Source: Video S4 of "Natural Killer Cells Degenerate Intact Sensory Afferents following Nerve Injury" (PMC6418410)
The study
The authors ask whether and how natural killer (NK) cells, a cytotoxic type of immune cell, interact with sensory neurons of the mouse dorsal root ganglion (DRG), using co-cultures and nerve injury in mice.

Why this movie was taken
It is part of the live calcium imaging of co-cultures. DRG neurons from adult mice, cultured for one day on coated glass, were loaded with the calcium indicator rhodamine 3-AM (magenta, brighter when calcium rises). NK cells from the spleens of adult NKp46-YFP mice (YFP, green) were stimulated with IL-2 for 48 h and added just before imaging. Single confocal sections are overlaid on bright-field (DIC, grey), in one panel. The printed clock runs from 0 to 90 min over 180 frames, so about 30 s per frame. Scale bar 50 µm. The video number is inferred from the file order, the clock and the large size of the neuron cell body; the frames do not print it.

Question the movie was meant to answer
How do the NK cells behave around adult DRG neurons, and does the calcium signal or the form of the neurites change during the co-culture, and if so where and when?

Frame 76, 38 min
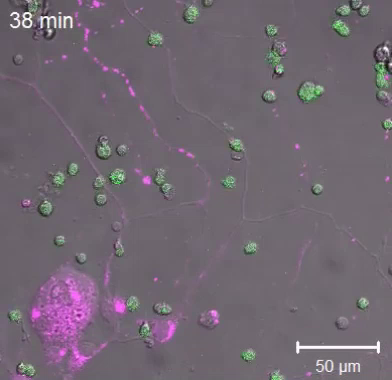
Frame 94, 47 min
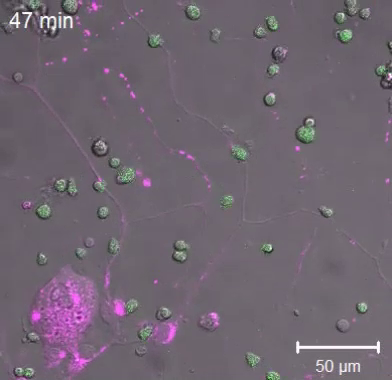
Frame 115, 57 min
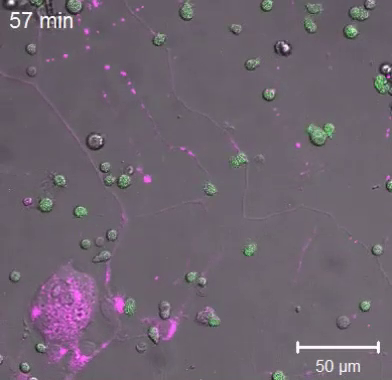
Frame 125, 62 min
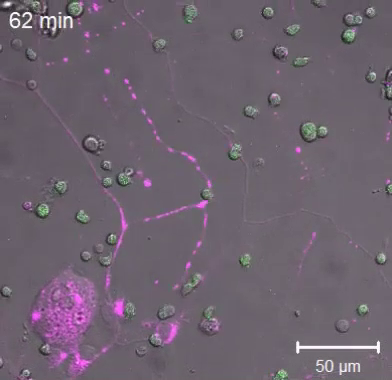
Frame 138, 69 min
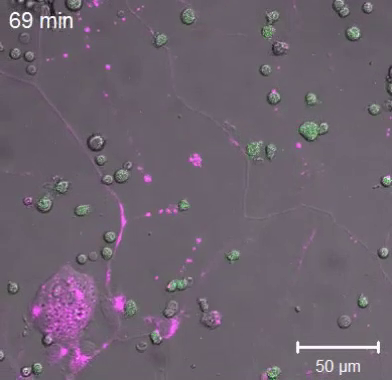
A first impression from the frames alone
One NK pair may link the second and third calcium episodes. Seen: two joined cells lie by the bend at 36-39 min, around the second rhodamine 3 rise. A pair is then found at successive positions farther down (43, 46, 49, 51 min) and is parked at the far end of the faint branch by 54-57 min. At about 61 min that branch, the bend, the bead chain and the main neurite light up together. Inference: if this is one pair, the same cells were next to both episodes, which would fit serial hits by one cytotoxic unit better than a random re-leak. The notes treat the two pairs separately. Against it: the pair travelled some micrometres off the branch, and another NK cell sat at the bend before the third surge.

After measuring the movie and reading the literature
One killer-cell pair, but no proven calcium link
Two joined killer cells really do crawl from beside a damaged nerve branch to the far end of another branch, but they were not touching the nerve where the second calcium episode began, and at the third a different killer cell, the one the authors marked, had just settled on the nerve.

No test of cause was possible here: there is no neuron-only movie, no perforin-deficient control, and frames are 30 s apart. What can be tested is whether the pair was in the right place at the right time.

The pair is real. One joined doublet (n = 1) can be followed without a break from frame 65 to 121. It starts beside the damaged branch, crosses the side branch at frames 81-85 and parks at the far end of the lower branch from about frame 101. It was not at the bend during the second episode but some 25 µm away.

Place and time do not support serial hits by this pair. The second episode begins at frame 69, mostly at the upper frame edge, and reaches the bend last, at frames 77-79. At onset neither pair cell, and none of 52 other detected cells, lies within 8 µm of the newly lit pixels. The edge cluster of NK cells was masked, so a contact there is possible. In the pair's favour, it was the second closest unit, closer than in 91% of other frames.

The third episode lights bend, side branch, lower branch, chain and main neurite between frames 121 and 122, with no change outside the arbor. It is real, but its origin is hidden. A pair cell lies 3.2 µm from lit neurite, yet the pair had been parked for about ten minutes and was as close or closer in 44% of frames. Two of 61 other cells were closer than the pair's centre: one by the main neurite and one at the bend. The bend cell reached the arbor at frames 115-116, about three minutes before the surge. Fig 1C shows this field around that surge, its arrowhead on the bend cell. That cell is not proven either: its proximity has no special timing, and adult events show no contact excess over time shifts (0.39 versus 0.32, 0.14-0.51), although the test recovers planted contacts at 50% and 100%. Those events are few, clustered bursts.

A faint rise beside the parked pair before the surge (12 to 19 grey levels) favours it, but the main-neurite junction beside another NK cell also rises (25 to 36).

Serial sublethal hits with calcium readout are known for CTLs (PMC8410835), and the source paper already reports contact, calcium surge and fragmentation in this movie. What is new is only a track of an unmarked doublet, and it weakens the proposed link.

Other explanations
For episode 3 (probabilities sum to about 100%):
1. Bend NK cell after contact, about 35%. For: on the arbor from f115-116, 2.6 µm from new pixels, nearest of 61 non-pair cells; marked by the authors' arrowhead. Against: origin unresolved; a second cell at 3.1 µm by the main neurite; no special timing.
2. Intrinsic re-leak or axon degeneration calcium entry with no hit at that moment, about 35%. For: branch already beaded; no detectable contact excess (0.39 vs null 0.32, 0.14-0.51). Against: no neuron-only movie.
3. A hit elsewhere on the neuron (main neurite, near soma or out of frame), about 22%. For: a cell at 3.1 µm from the lit main neurite; junction and near-soma signal rise beforehand. Against: slow drift, no step before f122.
4. The same pair hitting at both episodes, about 6%. For: one pair, second closest at f69, close at f122. Against: 15-17 µm away at f69, parked with no event at f122.
5. Gain, focus or splice artefact, <2%: outside signal flat, no duplicates, about 2 px shifts.
For episode 2: a trigger at or beyond the upper edge is likeliest, but the clock and the dense NK cluster there were masked, so contact there cannot be excluded.

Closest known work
PMC6418410 (source, opened): same movie and same third surge; reports contact, Ca2+ events and occasional fragmentation and marks the bend cell. Left as new: only the pair's track and the finding that it is not at the episode 2 onset.
PMC8410835 (opened), nearest outside paper: serial sublethal CTL hits seen as perforin-dependent Ca2+ influx at the contact (median 30 s; half-life of a hit 56.7 min). Same idea of separated hits adding up; differs in CTLs, tumour targets and a perforin-deficient control.
PMC1828617 (opened): IL-2-activated NK cells kill several targets in sequence; not repeated hits on one neurite.
PMC8973397, PMC6399429 (not opened, abstracts): Ca2+ entry accompanies DRG axon fragmentation after axotomy or NGF withdrawal; leads for the no-hit rival.

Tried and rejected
First tracker froze and was discarded. Hand-interpolated pair positions were off by a few pixels at some frames; final distances use the a check track. A check output was cut, so its null was redone. 'New pixels' near (146,180) are drifting debris and were masked.
Time-shift contact test: adult 49 bright components, 0.39 vs null 0.32 (0.14-0.51) with debris masked; a planted all-contact set gave 1.00 and a half-contact set 0.69 vs 0.28 (0.18-0.41), so it detects strong links but would miss weak ones. The 49 components fall in a few bursts, many from retracting beads, so they are not independent. Embryonic S3: 0.80 vs 0.81 for 74 events, near ceiling and uninformative.
My first claim that the bend cell links both episodes better was narrowed: nearer at f77-79 (11.5 vs 19.1 µm) but farther at f69 (26.6 vs 17.4). At f77-79 three other cells were closer still, some next to new pixels that may lie off this branch.
Episode 1: several cells within 8 µm, signal also in the upper-left neurite; unassigned.

